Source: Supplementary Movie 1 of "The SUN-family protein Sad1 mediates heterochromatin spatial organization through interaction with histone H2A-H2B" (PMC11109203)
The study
The authors examine whether Sad1, a SUN-family protein of the inner nuclear membrane in Schizosaccharomyces pombe, binds histones, where it sits in the cell, and whether it has a part in placing and silencing heterochromatin. Earlier work had placed Sad1 at the spindle pole body.

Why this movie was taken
It is part of the live-cell description of Sad1, alongside test-tube droplet and photobleaching experiments. Wild-type cells express Sad1 tagged with GFP (green) under its native promoter. There is a single panel; no second marker for the nuclear envelope or spindle pole body is described, and cell outlines are not marked. Time-lapse fluorescence microscopy, 2 min per frame for 40 min, shown at 3 frames per second; no clock is printed, and file frames may be repeated. For time-lapse, cells were held on an agarose pad. Scale bar 1 µm according to the supplement (the related still figure gives 2 µm).

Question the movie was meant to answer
How does the Sad1-GFP signal behave over time in living cells?

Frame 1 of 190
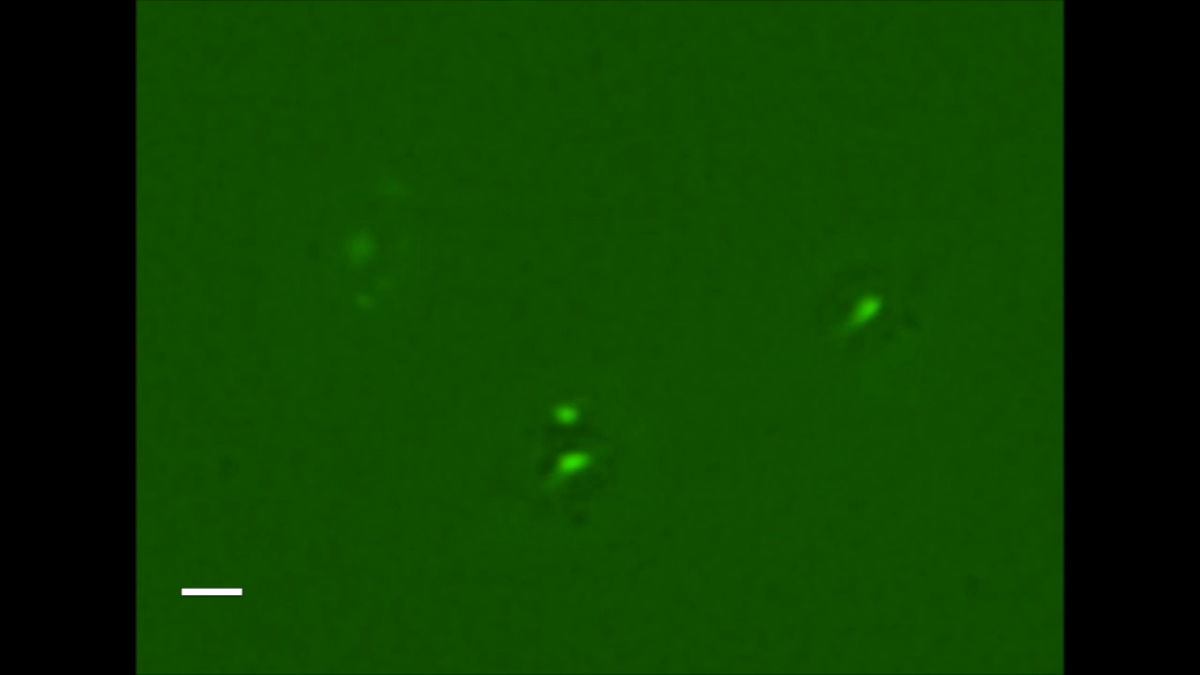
Sad1 spans the inner nuclear membrane of fission yeast. Its SUN domain lies between the two membranes, where, from other work, it binds KASH proteins such as Kms1 and Kms2 [PMC5981266], while its N-terminal region faces the nucleoplasm. This bridge anchors the spindle pole body (SPB) and, with partners such as Csi1, holds the interphase centromeres beneath it [PMC7618776], so cytoplasmic microtubule forces can reach chromatin. The movie asks whether Sad1 stays at that one site or also forms other assemblies that move, merge or split, as a protein contacting heterochromatin elsewhere on the envelope might.

At the start, Sad1-GFP is concentrated in a few compact foci. One isolated bright focus fits the single SPB expected of an interphase nucleus. A very weak, spotty arc lies to one side of it, reaching about 1.6 to 3.3 µm away, roughly the width of a nucleus; this is probably a little Sad1 on the rest of that envelope. Two other bright foci lie close together, about 0.8 to 1.6 µm apart given the uncertain scale; they could be separated SPBs on a short spindle, an SPB plus a second Sad1 cluster on the same envelope, or foci of neighbouring nuclei. Two of the bright foci trail a tapering tail, perhaps Sad1 spreading along the membrane, although movement during exposure or defocus could produce it. A fainter group of several spots probably belongs to another nucleus, out of focus or with less Sad1 gathered. Without an envelope or SPB marker, one frame cannot decide.

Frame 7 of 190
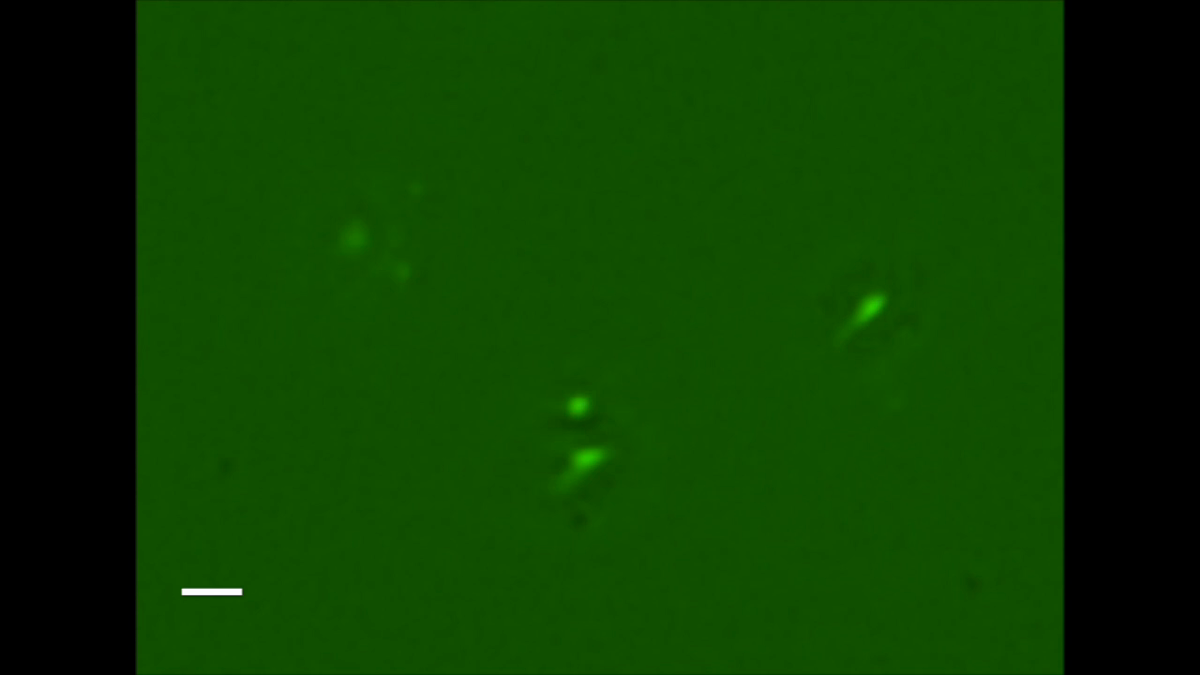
Sad1 stays gathered in the same bright foci while those foci shift position, as expected if each stable assembly is carried by a moving nucleus or slides along its envelope. The two neighbouring foci each move about a quarter to half a micrometre in roughly the same direction, and their spacing grows by only about a tenth (0.1 to 0.2 µm). This suggests one shared envelope or a short spindle that is elongating slowly, if at all. Since this is probably a single 2-min step, anaphase B, which in other fission yeast work adds about 0.75 µm per minute [PMC6517423], is unlikely. The isolated focus hardly moves, so whole-field drift cannot explain everything.

The faint group rearranges more: the broad spot shifts slightly while smaller ones appear in new places beside it. Small Sad1 clusters may be diffusing in the membrane or entering and leaving focus; at this interval their identities cannot be followed. The tails persist and lengthen slightly, but they point the same way in separate places, making an optical or motion effect more plausible than membrane spreading. No fusion or splitting is visible.

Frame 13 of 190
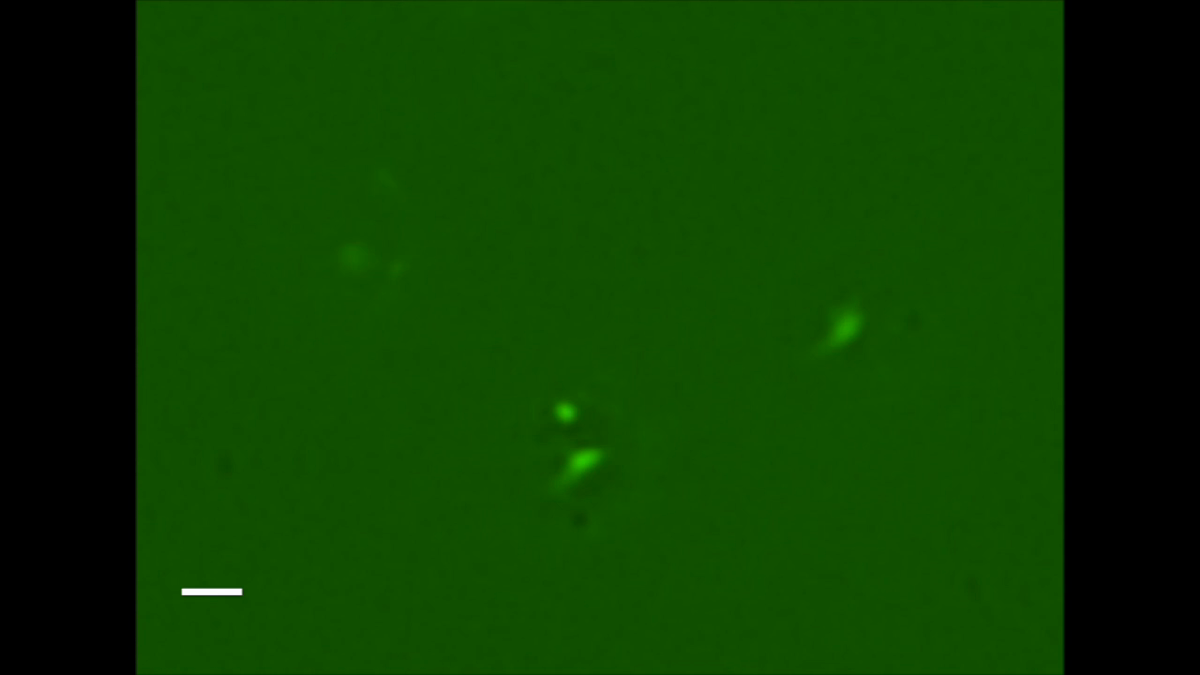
The Sad1 assemblies stay intact while their nuclei, or their sites on the envelope, shift by different amounts. The isolated focus, nearly still before, now moves farthest, about 0.5 to 1 µm in probably one 2-min step, and becomes broader and dimmer. An SPB pushed by cytoplasmic microtubules could move this way, as known from other interphase fission yeast work, though nuclear rolling is also possible. The dimming more likely means it left focus than that Sad1 dispersed.

The close pair keeps almost the same spacing while its axis turns roughly 10 degrees, mostly because the round focus shifts. Two sites on one rotating nucleus or a short, constant-length spindle would both fit; anaphase elongation still does not.

In the faint group, the broad spot shifts and fades, and its small companions weaken or change place. Since the pair remains bright, uniform bleaching alone cannot explain this; defocus or loss of Sad1 could. No fusion or splitting is evident.

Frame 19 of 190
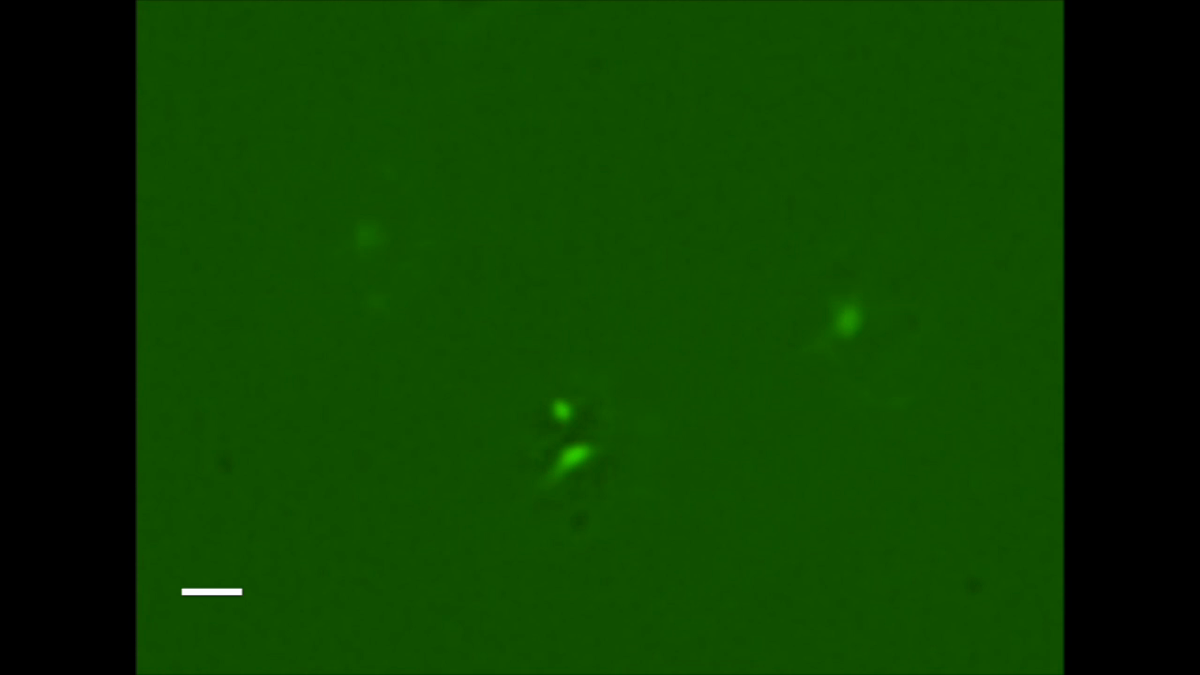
Sad1 holds together in the close pair while its two sites shift slightly against each other. The tailed focus moves about 0.15 to 0.3 µm, the round one less, so their spacing shrinks by several percent and their axis turns a few degrees. This continues to argue against an elongating spindle; two sites on one turning nucleus, seen in projection, would fit, though neighbouring nuclei remain possible.

The isolated assembly has slowed after its large shift. It is now rounder and dimmer, its tail almost gone, probably because it has moved deeper out of focus, although some loss of Sad1 cannot be excluded. The round partner beside the tailed focus has no tail, so motion of the whole field cannot explain the tails; depth-dependent blur or real membrane spreading could.

The faint group moves most: its broad spot shifts about 0.4 to 0.9 µm, its former companions disappear and a weak spot appears elsewhere. Nuclear rolling or diffusing clusters could do this. No fusion or splitting is visible.

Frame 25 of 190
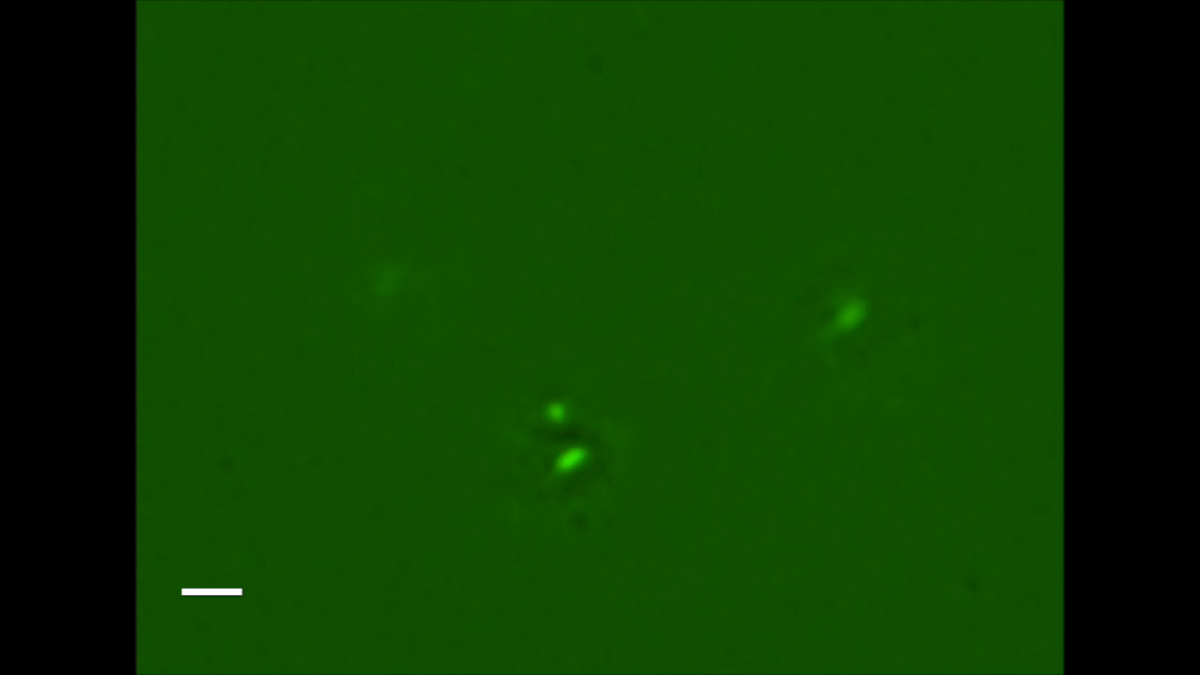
Sad1 stays concentrated at both sites of the close pair. Each shifts only about 0.05 to 0.2 µm, their axis turns only a couple of degrees, and their spacing recovers about half of what it lost in the previous step. These small, reversing changes fit two sites on one envelope that rocks or tilts, or a constant-length spindle, better than an elongating one.

The tailed focus draws into a shorter, brighter body, while the isolated focus barely travels but becomes elongated and regains a short tail. The isolated assembly therefore had not lost its tail for good. Tails that come and go between frames probably reflect each assembly's depth or orientation, although Sad1 gathering from nearby membrane into the focus could also shorten one.

In the faint group, one dim, broad spot now lies between the two former positions. It could be either assembly after moving, with the other out of focus, or both after merging; the 2-min gap cannot distinguish these, so no fusion can be claimed.

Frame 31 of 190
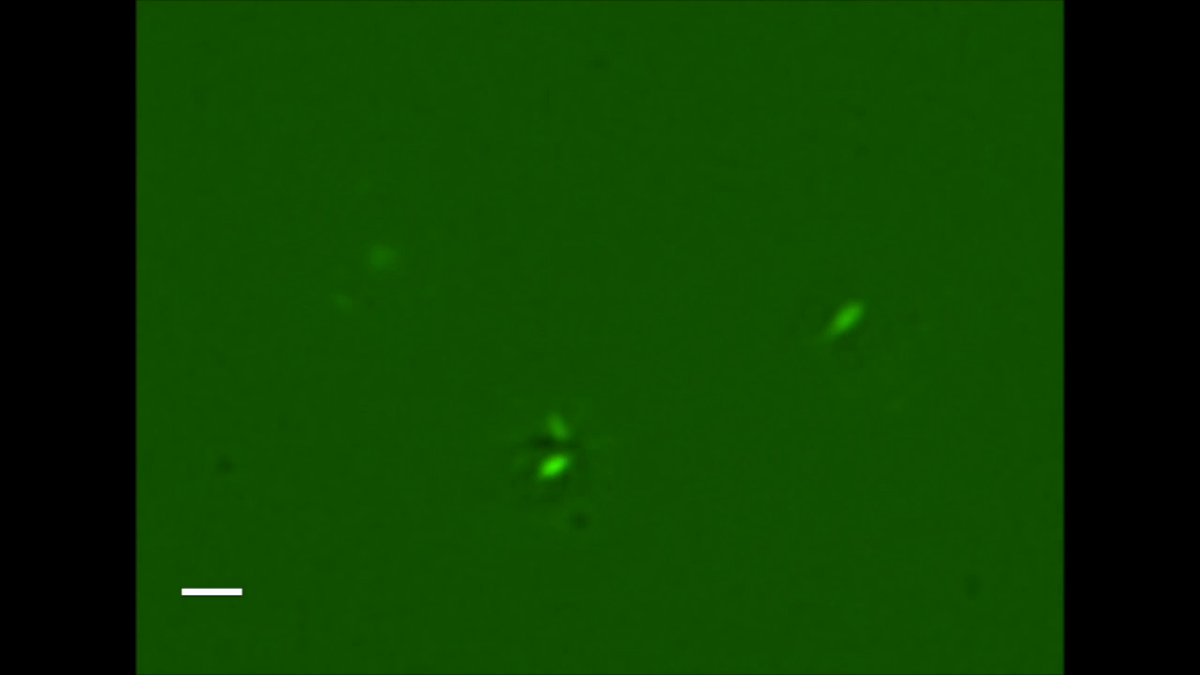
The two Sad1 assemblies of the close pair approach one another in projection: each moves about 0.3 to 0.6 µm, their spacing falls by roughly a fifth and their axis turns about 25 degrees, the largest rearrangement of the pair so far. A nucleus rolling and tilting could carry both sites this way, as could Sad1 sites sliding along the envelope; a short spindle would have to tilt or shorten. They remain separate, so this is not fusion.

The formerly round focus dims and stretches along a different direction from its partner. A single shared smear therefore no longer explains all the tails, although astigmatic defocus, separate motion or two unresolved Sad1 clusters could.

The isolated focus barely travels but sharpens and brightens, supporting its earlier dimming as defocus rather than lasting Sad1 loss. In the faint group, the broad spot shifts and a weak second one is visible again, giving no support to a lasting merger, though its identity is uncertain.

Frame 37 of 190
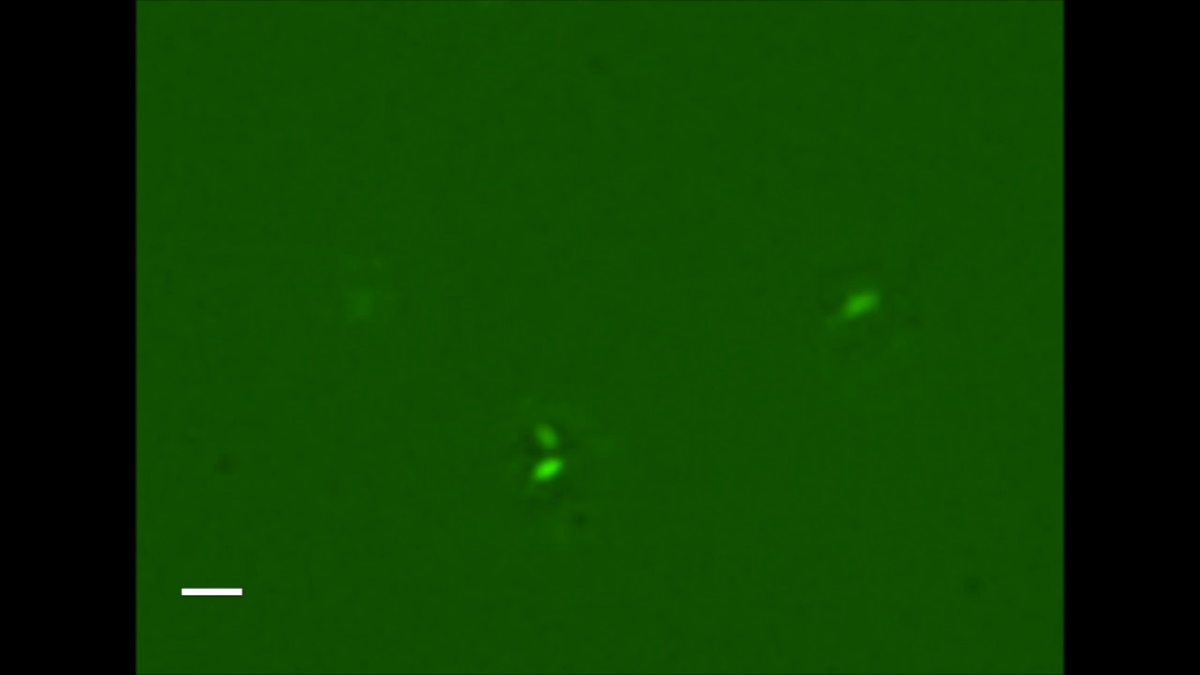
The two Sad1 sites of the close pair draw nearer for a second step. Their projected spacing falls another 15% or so, to about two thirds of its value two steps ago, while their axis turns less than 10 degrees. Most of the approach comes from the formerly round focus, which moves about 0.25 to 0.5 µm; its brighter partner moves roughly half as far. A normally progressing spindle would not be expected to keep shortening, so an SPB and a second Sad1 cluster sliding along one envelope, or a tilting nucleus, now fits better. The moving focus becomes more compact rather than blurrier, which slightly weakens tilt as the sole cause. A gap remains, so they have not fused.

The isolated assembly moves about 0.3 to 0.7 µm, away from its tail, and dims slightly, showing that nuclear or SPB motion continues elsewhere.

In the faint group, one very dim spot dominates near the weaker site, with only traces near the former broad one. Defocus, movement or Sad1 loss could explain this, and spot identity is again lost.

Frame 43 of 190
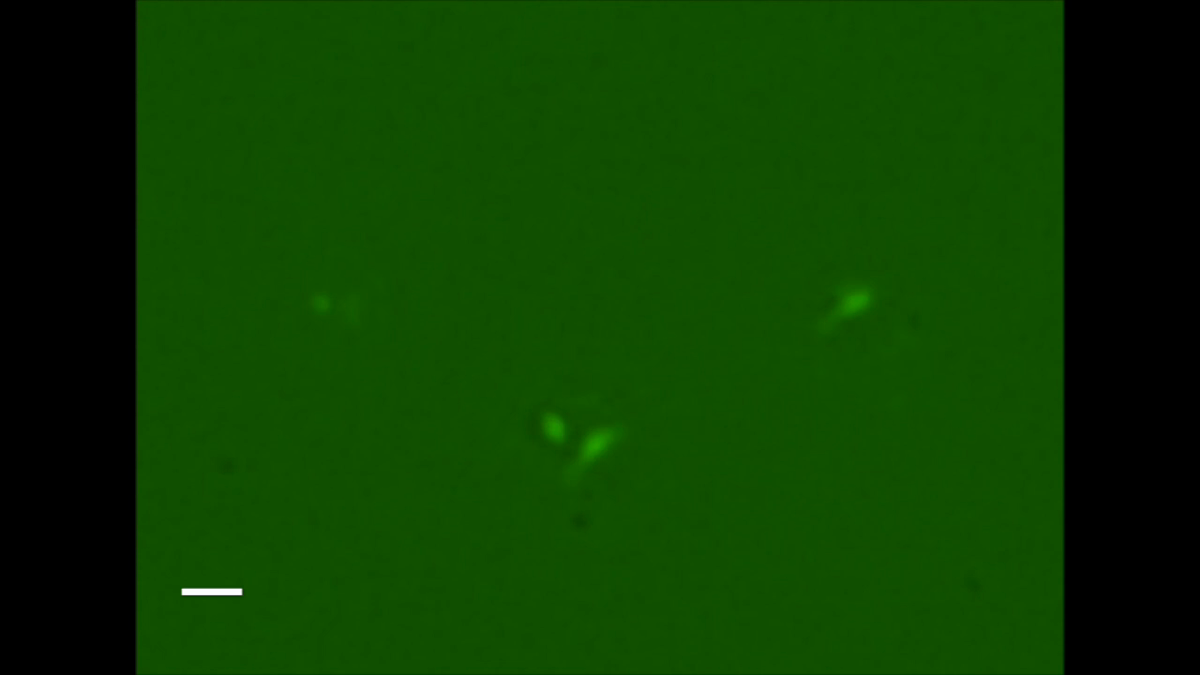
The closest approach of the two Sad1 assemblies ends without fusion. The brighter site swings about 0.9 to 1.8 µm around its partner, which moves only about a fifth as far. Their axis turns by nearly 70 degrees and their projected spacing grows by roughly 40%, close to its value before the approach, if their distinct shapes identify them correctly. So unequal a movement could reflect an SPB pushed along the envelope past a second Sad1 cluster, or a nucleus turning about an axis near the slower site. Neighbouring nuclei moving independently, or a short spindle pivoting, remain possible. The regained spacing suggests the approach was reversible movement or tilt rather than steady convergence.

The travelling assembly dims and regains a long tail, probably through defocus, although Sad1 spreading cannot be excluded. The isolated focus barely moves, but its tail lengthens too. In the faint group, a compact spot now stands beside a weaker, broad one, again giving no support to lasting merger or steady Sad1 loss, but this could be new spots coming into focus.

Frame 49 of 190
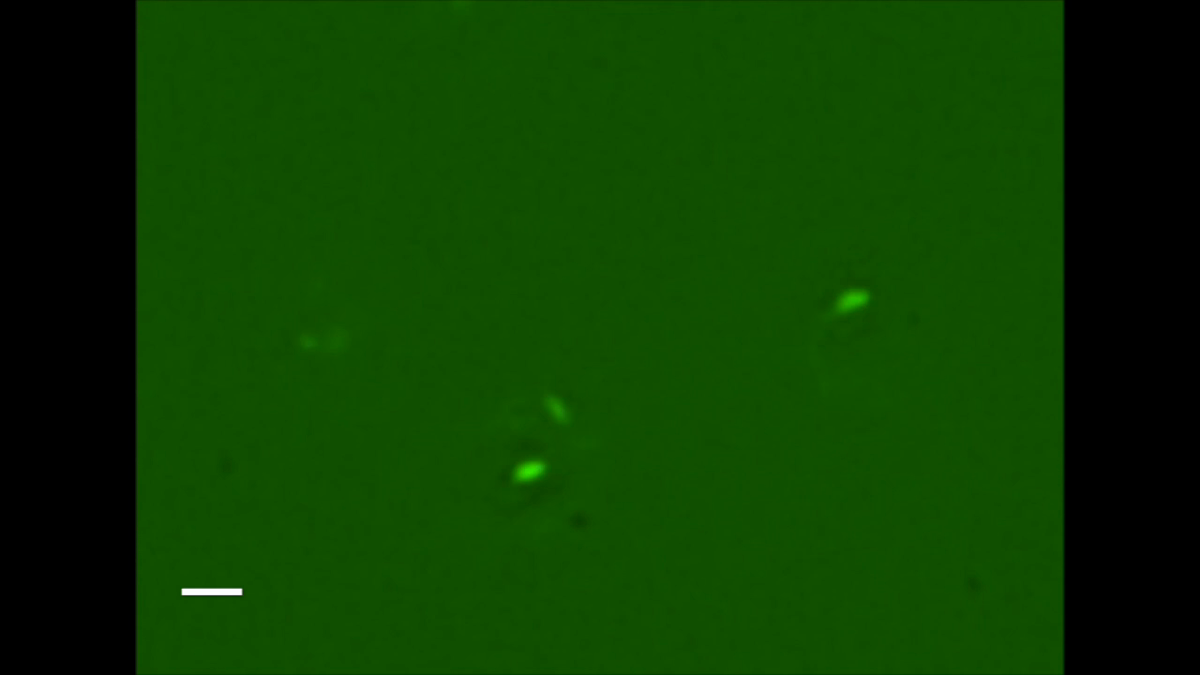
The two Sad1 sites of the close pair change places relative to each other again and separate. The formerly tailed focus moves about 1.2 to 2.4 µm, while its partner moves only about a quarter as far. Their axis turns by roughly 95 degrees and their projected spacing grows by nearly half, to its widest so far. This identification relies on shape; swapped identities would mean two more equal moves. A turning nucleus or an SPB sliding along its envelope could do this. Neighbouring nuclei or a pivoting, lengthening spindle are now somewhat harder to exclude, though one wider step does not show anaphase.

The travelling focus becomes compact and bright, and the nearly stationary isolated focus also sharpens and loses most of its tail. This favours refocusing over Sad1 spreading and regathering. The partner dims and narrows, so depths probably differ.

In the faint group, two spots shift together by about 0.6 to 1.3 µm with similar spacing, as if carried by one nucleus. No fusion or splitting is visible.

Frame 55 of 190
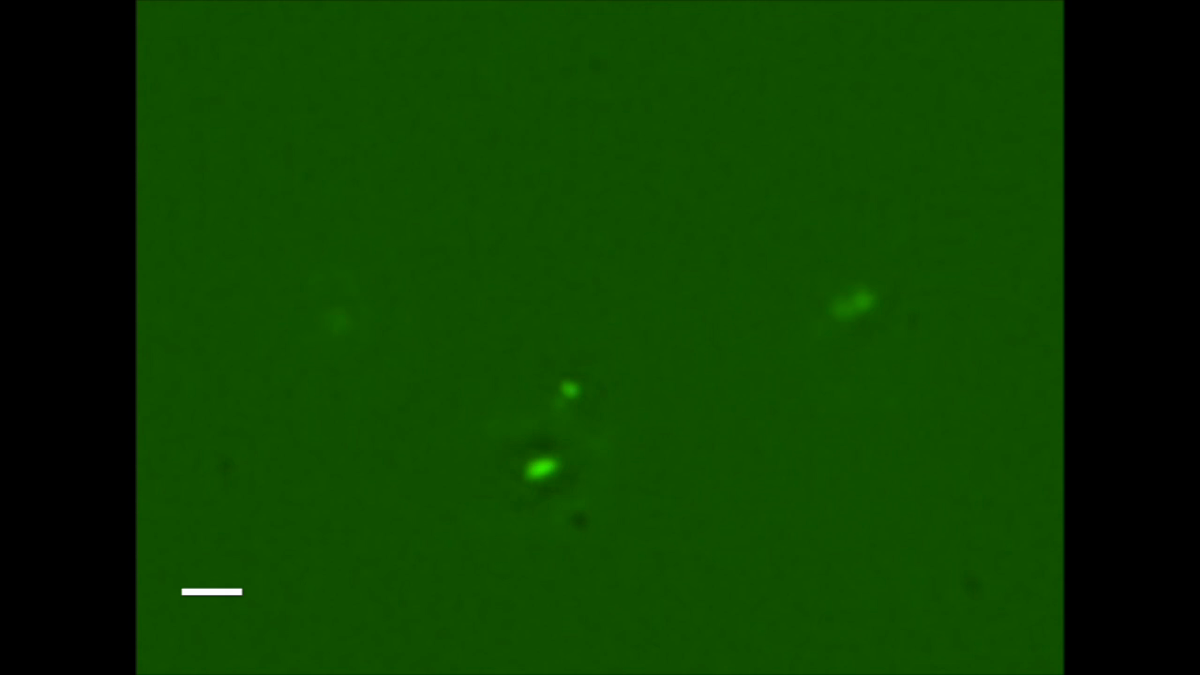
The two Sad1 assemblies of the close pair separate for a second step, with spacing up by roughly a quarter to about 1.4 to 2.8 µm while their axis turns only about 5 degrees. The smaller site moves about twice as far as its bright partner. Steady widening along a nearly fixed axis makes a lengthening spindle more plausible than before, but the rate, about 0.13 to 0.27 µm/min, is slower than anaphase B usually is. Tilt, sliding along one envelope or separate nuclei still fit; at the larger scale, the spacing approaches or exceeds a typical interphase nuclear diameter.

The smaller site rounds up, probably by refocusing. The isolated assembly stays in place but dims and shows two touching lobes. These could be separating SPBs, an SPB beside another Sad1 cluster, or defocus, so splitting is not established.

In the faint group, one dim, broad spot remains; movement out of focus, merging or Sad1 loss cannot be distinguished.

